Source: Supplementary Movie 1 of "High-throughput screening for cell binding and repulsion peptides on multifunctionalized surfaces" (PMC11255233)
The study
The authors synthesise high-density arrays of thousands of short peptides on glass slides, seed human SW620 colorectal cancer cells on them, and measure how each peptide affects cell adhesion.

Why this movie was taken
To follow over time how cells settle on a surface patterned with two peptides picked from the screen. One peptide (IAMTPPNATEASKPQ) is printed as the letters KIT, the other (DRLSAEINRPDYLDF) fills the space between the letters. The cells are SW620 mCherry TOP-GFP: magenta is constitutively expressed mCherry; turquoise is GFP from the TOP-GFP reporter of Wnt pathway activity. About 10 million cells in 3 ml medium were put on the chip and imaged live at 37 °C on a confocal microscope. Single panel. The small printed clock starts at 0 and appears to read about 18 h at the end; the text states 24 h of observation. The scale bar is unlabelled, probably 100 µm as in the related figure.

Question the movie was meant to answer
How does the distribution of the cells over the patterned surface change with time after seeding, if at all?

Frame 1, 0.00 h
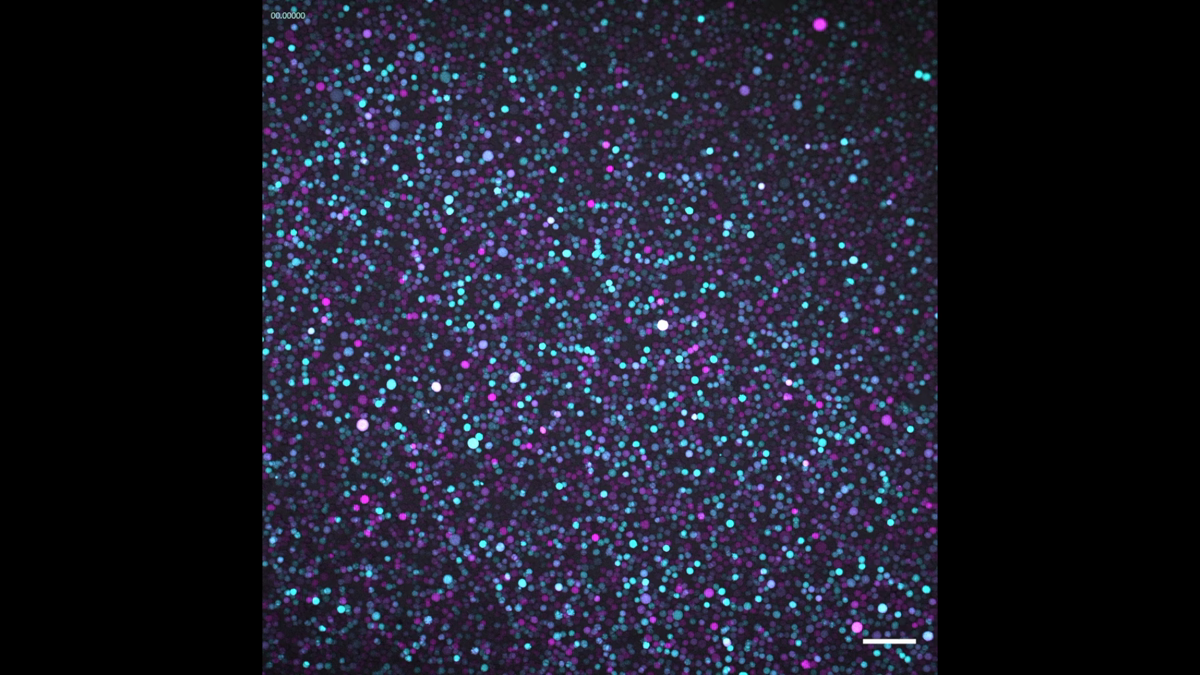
The SW620 cells have just sunk onto the chip under gravity and do not yet distinguish one peptide from the other. They lie as a dense, nearly even carpet, with no trace of the letters KIT; the dimmer upper corner is probably uneven illumination rather than sparser seeding. Almost every cell is round and separate, as expected of cells detached for seeding that have not spread, though SW620 cells often stay fairly rounded even when attached.

These cells come from a lymph-node metastasis of a colorectal cancer. In general, such cells hold a surface through integrins and other receptors, which bind ligands directly or through proteins adsorbed from the medium, then reinforce the contact with actin. Where binding is weak, cells can roll, drift or cling to neighbours instead. The experiment asks whether two 15-residue peptides differ enough in this grip to sort an initially uniform population.

mCherry marks the cells, while TOP-GFP reports β-catenin/TCF transcription. SW620 cells carry mutant APC, so this pathway is active without added Wnt, yet reporter brightness already varies widely between neighbours. That variation shows no pattern matching the letters and was probably present before seeding, so it cannot be read as a response to the peptides.

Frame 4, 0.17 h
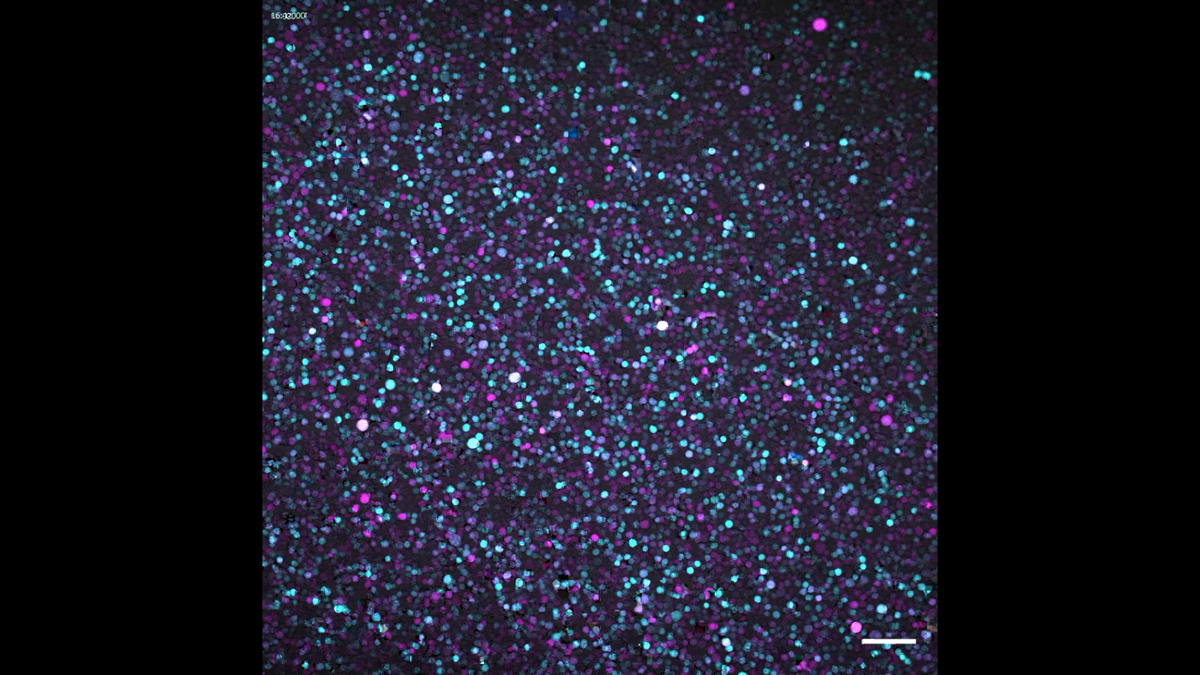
Over these first minutes the SW620 cells stay where they landed and remain unsorted. The brightest cells and their neighbours keep nearly the same arrangement, only a few shift by about a cell width or less, and no letter outline appears. Under the overlapping digits the clock reads 16:42, so about 17 minutes have passed.

Staying put does not yet show firm grip: in still medium, gravity and crowding could hold a round cell in place even on a poorly adhesive peptide. In other adherent cells, receptors can engage within minutes, but actin-driven spreading and reinforcement usually take tens of minutes to hours. Any difference between the peptides is therefore probably still confined to early, weak contacts that this view cannot resolve. The newly ragged cell edges look like video compression, so they cannot be read as spreading or blebbing. TOP-GFP remains just as mixed between neighbours, with no pattern suggesting a Wnt response to either peptide.

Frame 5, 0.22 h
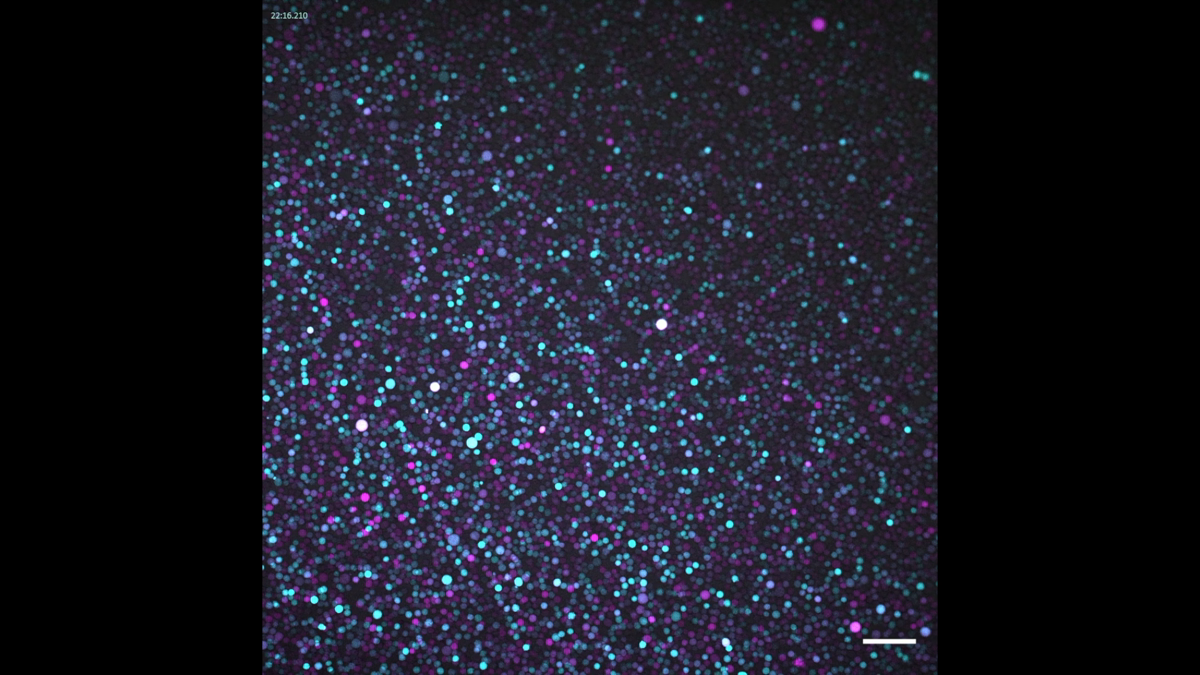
At about 22 minutes on the clock, the SW620 population is still unsorted. The brightest cells and many of their ordinary neighbours, including a short row of TOP-GFP-positive cells, hold their arrangement to within about a cell width, and no letter outline emerges. Cell outlines are smooth and round again, supporting the earlier reading that the ragged edges were compression and not blebbing or spreading.

The cells are therefore probably still in passive or early receptor-mediated contact, without visible actin-driven flattening. Cells over both peptides would look alike at this stage if gravity and crowding hold them in place, so equal coverage does not yet mean equal adhesion. Cells toward the upper right look dimmer in both mCherry and TOP-GFP but remain closely packed, which fits uneven illumination or focus better than cell loss or falling Wnt activity.

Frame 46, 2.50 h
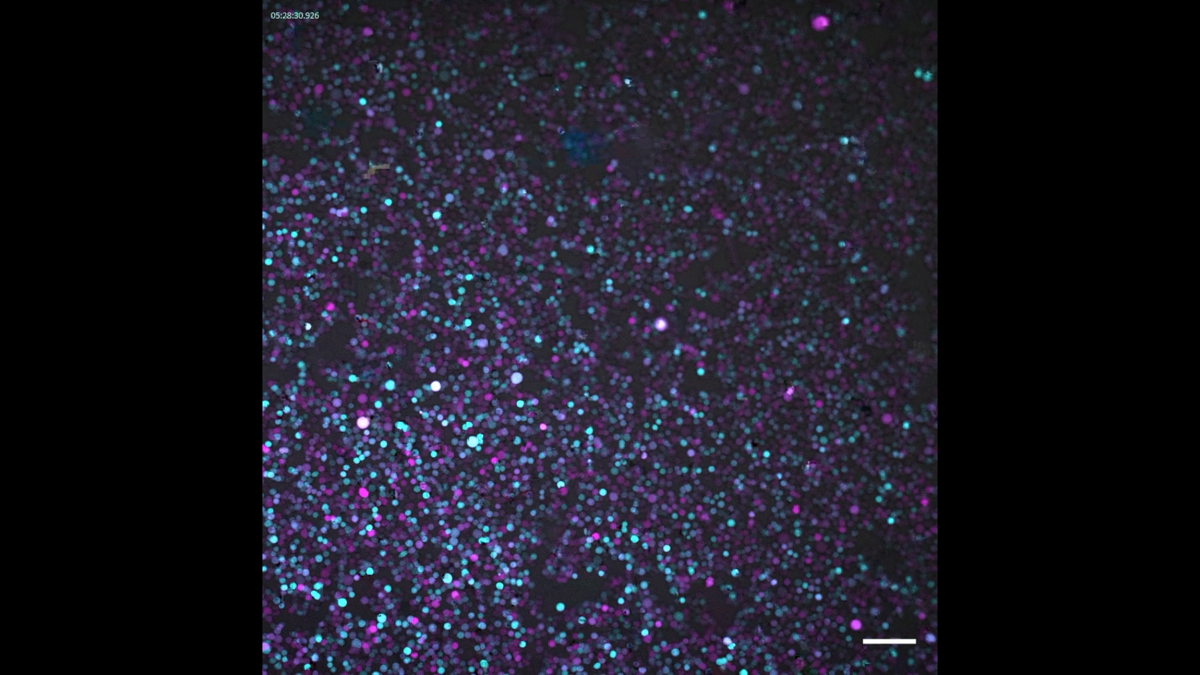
By 5.5 h on the clock, the SW620 carpet has begun to break up: cells are withdrawing from some areas and leaving bare patches several cells wide. The thinning is gradual and starts early. Cell density where the gaps will open is already about a fifth below the surroundings by 2.5 h and about half of it by 5.5 h, with gaps plain to the eye from roughly 3.5 h. Bright landmark cells outside the patches hold position within about a cell width, so this is local sorting and not drift of the whole layer.

Most cells stay round, so the gaps do not come from obvious spreading. Followed from frame to frame, cells in the thinning areas shift sideways to the margins and pile up there, which fits cells on weak contacts being drawn into neighbouring clumps by cell-cell adhesion and cortical tension. Some could also lift off.

The patches are irregular and no letter can yet be read, but similar patches are starting to recur at a regular distance across the field, only just above chance. That is a first hint that a printed pattern, and so peptide grip, decides where cells let go. TOP-GFP stays mixed between neighbours, with no pattern tied to the gaps.

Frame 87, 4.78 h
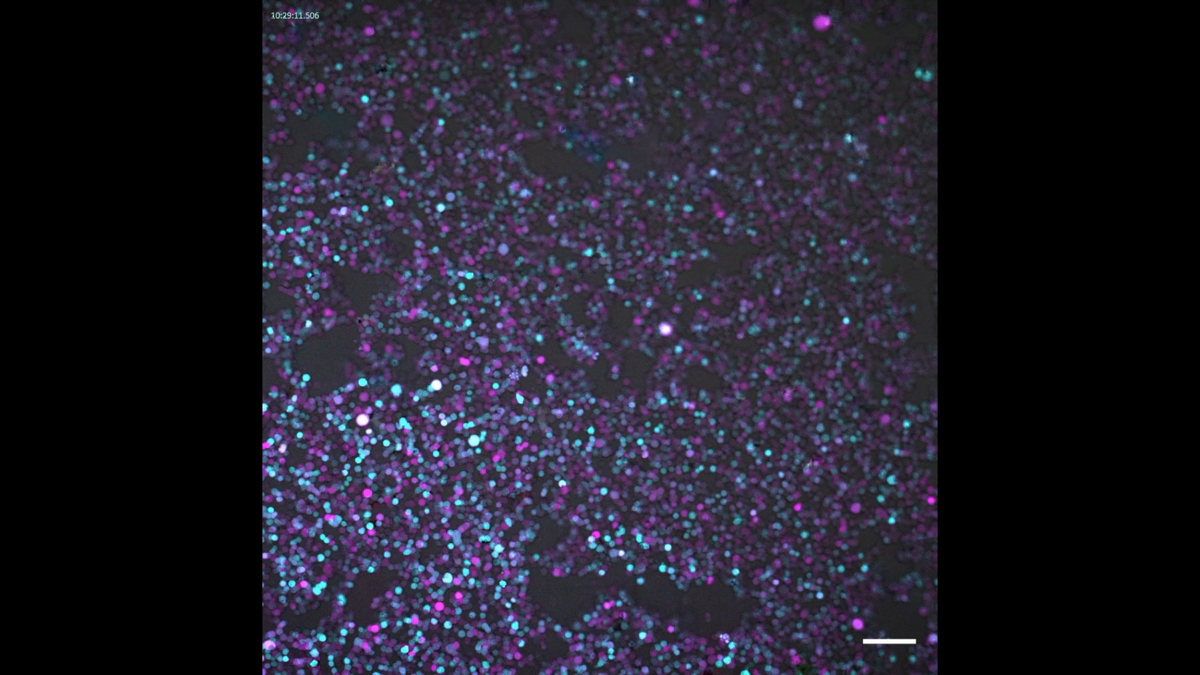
By 10.5 h the SW620 layer has become cell-rich ground around persistent openings that now spell the printed letters, because cells keep leaving the strokes. Turned on their side, the long lower gap with its pockets reads as a T, the central and oblique openings as a broken K and the upper central opening as an I, with parts repeated in the neighbouring rows. Such repetition is not expected from clumping alone, so the letter peptide, IAMTPPNATEASKPQ, probably holds these cells less well than the surrounding one.

The gaps clear and merge mostly between 5.5 and about 8 h, then more slowly. By 10.5 h the strokes carry about a quarter of the cell density found between them. Cells starting on the strokes creep outward to the margins, while landmark cells between strokes stay within about a cell width. Most remain round, which favours weakly held cells being pulled into cohesive neighbours over vigorous crawling, though some may detach.

One large cell bright in both markers breaks into a cluster of small fragments between about 7 and 8 h, probably by apoptosis. Cell death could therefore contribute to loss, though this cell did not visibly open a gap. TOP-GFP remains mixed, including along gap margins.

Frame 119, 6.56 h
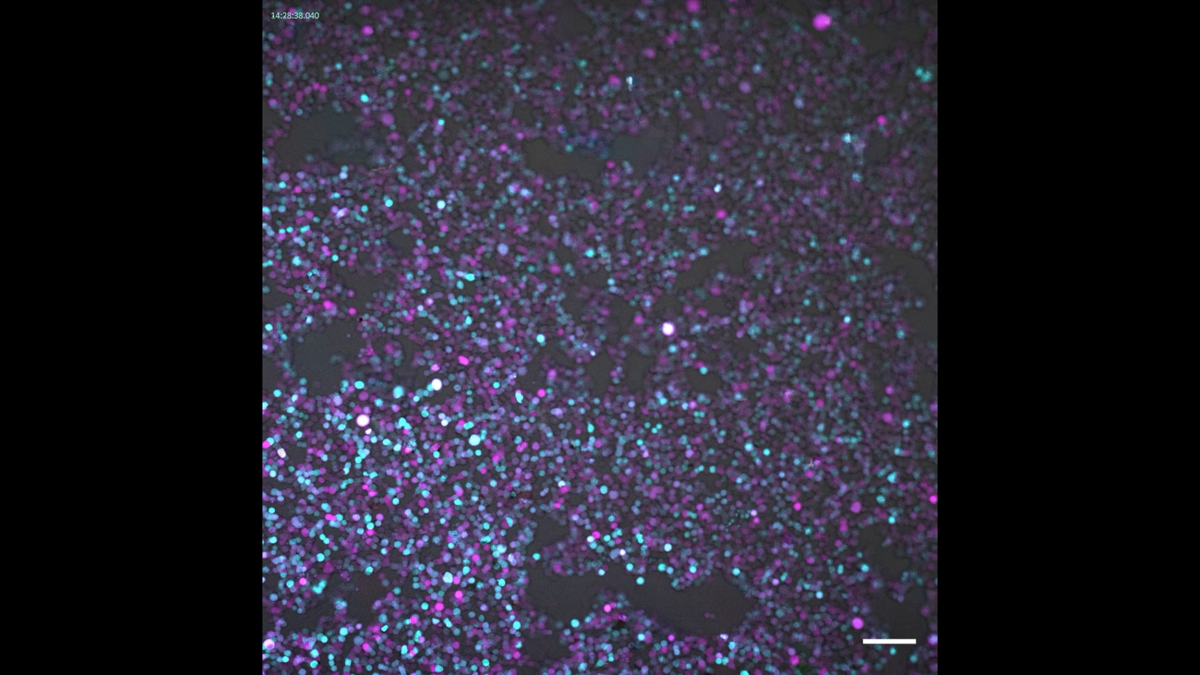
The SW620 layer largely holds its letter-shaped openings from 10.5 to 14.5 h on the clock, with slow remodelling at their edges. The long lower gap, the stem of the sideways T, loses a sparse chain of cells near one end; the two parts of the lower-left gap join; and the upper opening nearest the left edge spreads sideways. Most bright landmark cells barely shift, so these small gains come from cells at or inside the strokes. Probably the cells on the ground between the letters are held well enough, by peptide, adsorbed protein or neighbours, to resist further retraction.

Bare surface is not recolonised although it lies within reach, which argues against vigorous migration and fits poor grip on the letter peptide, though cell-cell cohesion could help hold the margins.

A bright mCherry cell inside the dense lower-left area becomes lobed from about 12.9 h and is several touching bodies by 14 h, by apoptosis or abnormal division, and no gap forms there. Another beside the left-hand gap turns into a grape-like cluster at about 13.9 h, probably the start of apoptosis. Scattered death therefore looks like a minor contributor to the openings. TOP-GFP shows no consistent change at gap margins.

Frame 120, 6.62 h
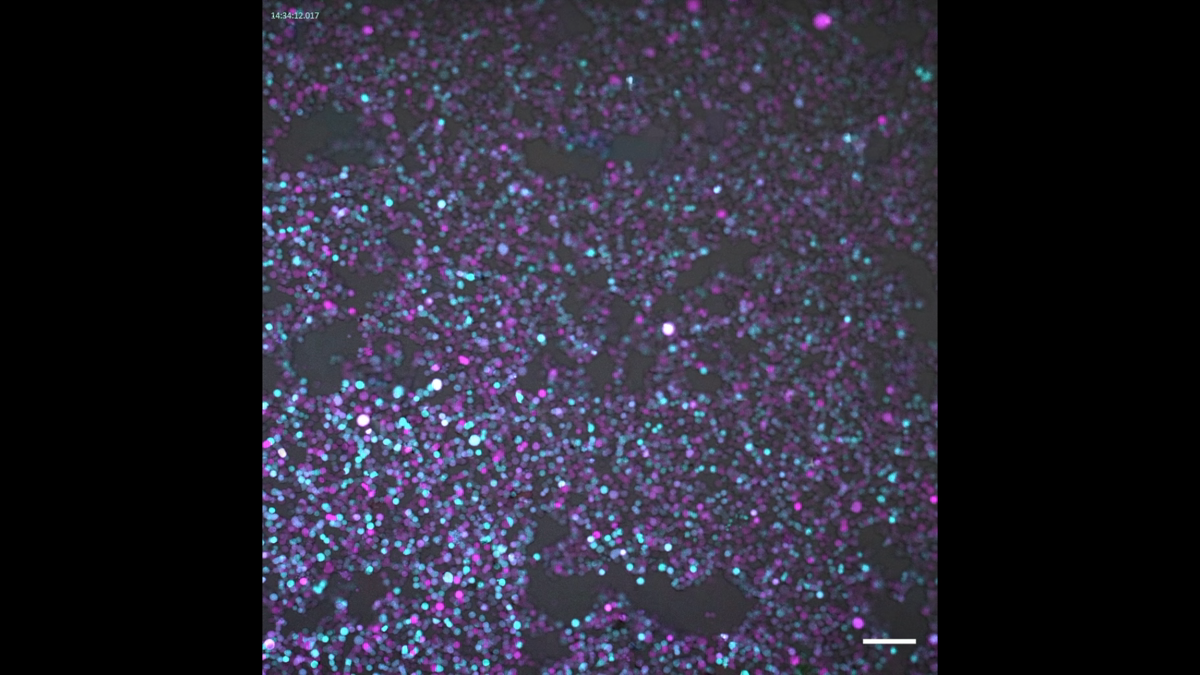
Over about five and a half minutes on the clock (14:28 to 14:34), the SW620 layer does not visibly change. Gap margins, the cells lining them and the bright landmark cells all keep their places, with no new gap, recolonisation or cell breakup. Cells at the margins are therefore not retracting or crawling fast enough to show within minutes, which fits the slow edge remodelling seen over the preceding hours. The openings keep their sideways-letter shapes, but so brief a hold cannot separate firm peptide binding from cells anchoring one another.

The cells in the narrow strand crossing the left-hand gap are blurred while their neighbours on the dense ground are sharp, so they probably sit above the chip as a small clump, holding each other more than the surface. The faint patch of glow over the upper central opening is different: it has kept one fixed place since the first hour, when it blotted out mCherry below the level of bare surface, so it is a video artefact and not raised cells. TOP-GFP is unchanged at gap margins.

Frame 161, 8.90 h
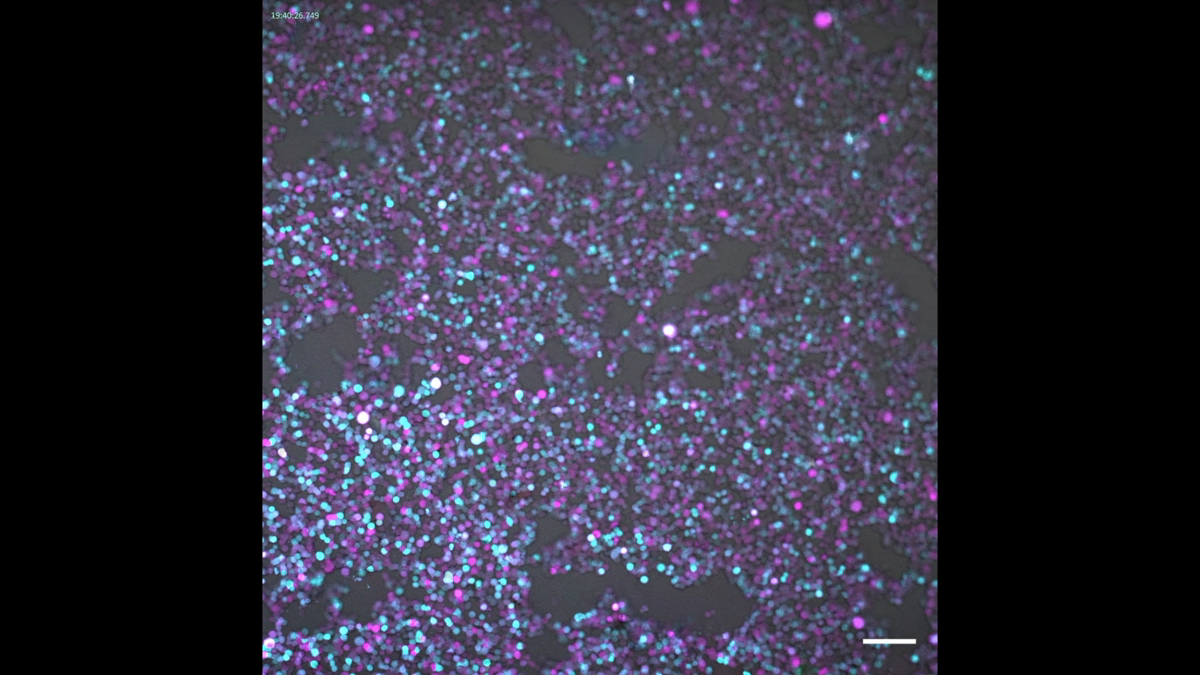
From 14.5 to about 19.7 h on the clock, the SW620 layer stays near its balance, with slow local retraction. The central openings within the sideways K begin to join as the thin strands between them thin or shift, and the oblique opening becomes more continuous. The other broad openings and bright landmark cells hardly move. Cells in narrow strands have few neighbours to brace them, so weak grip there probably lets tension pull them into larger groups.

Beside the left-hand gap, the mCherry cell that was already clustered at 14.5 h spreads into granules at about 15 h, which draw together into one small body by 17 h. This fits apoptosis, and at a margin such loss could help thin the edge, though no large opening follows. In the same gap, a blurred TOP-GFP cell comes into focus at about 16.6 h without joining the dense ground, so some cells on the strokes are probably loosely held above the chip and can resettle.

Bare surface remains almost uncolonised. Some gap edges are straight, as the border of a printed stroke would be, and the openings keep the letter shapes and their repeats. The density contrast also grows a little, which continues to favour weaker grip on the letter peptide.

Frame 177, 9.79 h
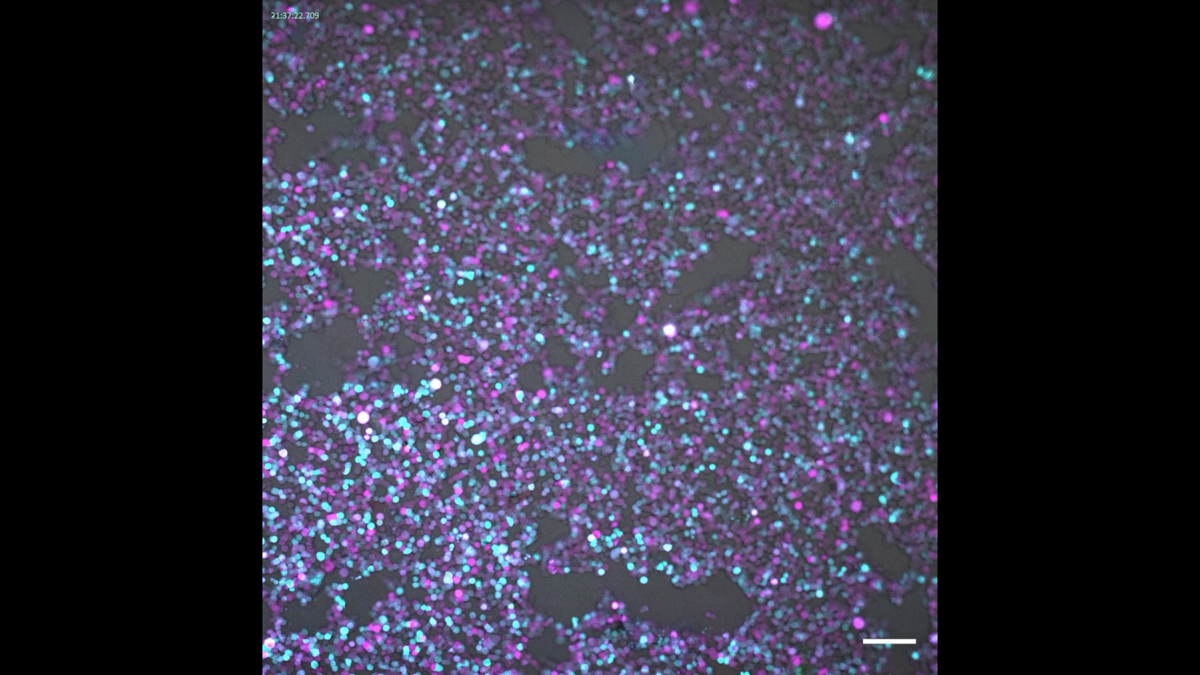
The SW620 layer is close to a standstill from 19.7 to 21.6 h on the clock. The letter-shaped openings keep their outlines, bright landmark cells keep their places, and change is limited to small shifts in the central strands and at gap edges. Most of the weakest-held cells have probably already moved or left, and those remaining are anchored to the surface, to each other, or both, though the thin strands could still yield.

In the lower-left gap, a few blurred TOP-GFP cells become sharper by about 20 h while nearby cells stay in focus. They may be loosely held cells settling back onto the chip or being drawn toward neighbours, so this is not clear recolonisation. On the upper rim of the long lower gap, one mCherry-bright cell turns granular by about 20.3 h, probably from apoptosis, without visibly widening the gap. Small TOP-GFP-bright fragments also appear on the lower rim at about 20.8 h, probably another dying cell.

Openings this stable, in the shape of the printed strokes, fit a lasting difference in grip between the two peptides, with cell cohesion helping to hold the margins. TOP-GFP shows no margin-specific change.

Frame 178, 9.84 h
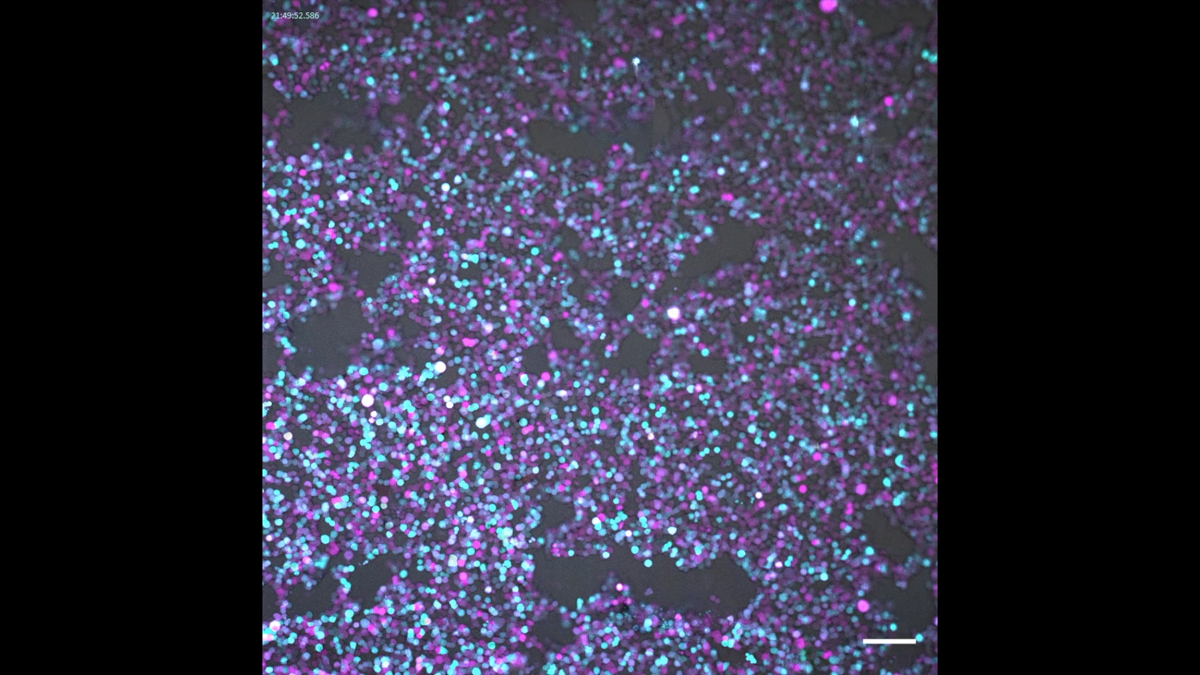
The SW620 layer keeps its internal arrangement over these 12 minutes, although the whole field shifts by about two to three cell widths. Bright landmark cells, their neighbours and the gap margins all move together by the same amount, so this is almost certainly movement of the chip or stage and not collective migration. No strand breaks and no opening closes, and the sideways letters move as one piece. If the chip itself was nudged, the cells stayed put through it, but a shift of the view alone would not test their grip.

The faint glow over the upper central opening disappears at the same moment. It had stayed fixed in the picture for many hours and does not travel with the cells, so its loss is a refresh of the video image and not detachment. Many cells also look crisper and brighter in both markers, mCherry by about a third and TOP-GFP by about two fifths, within one frame. A focus or image-quality change explains that best, so the apparent gain in TOP-GFP is not evidence of rising Wnt activity.

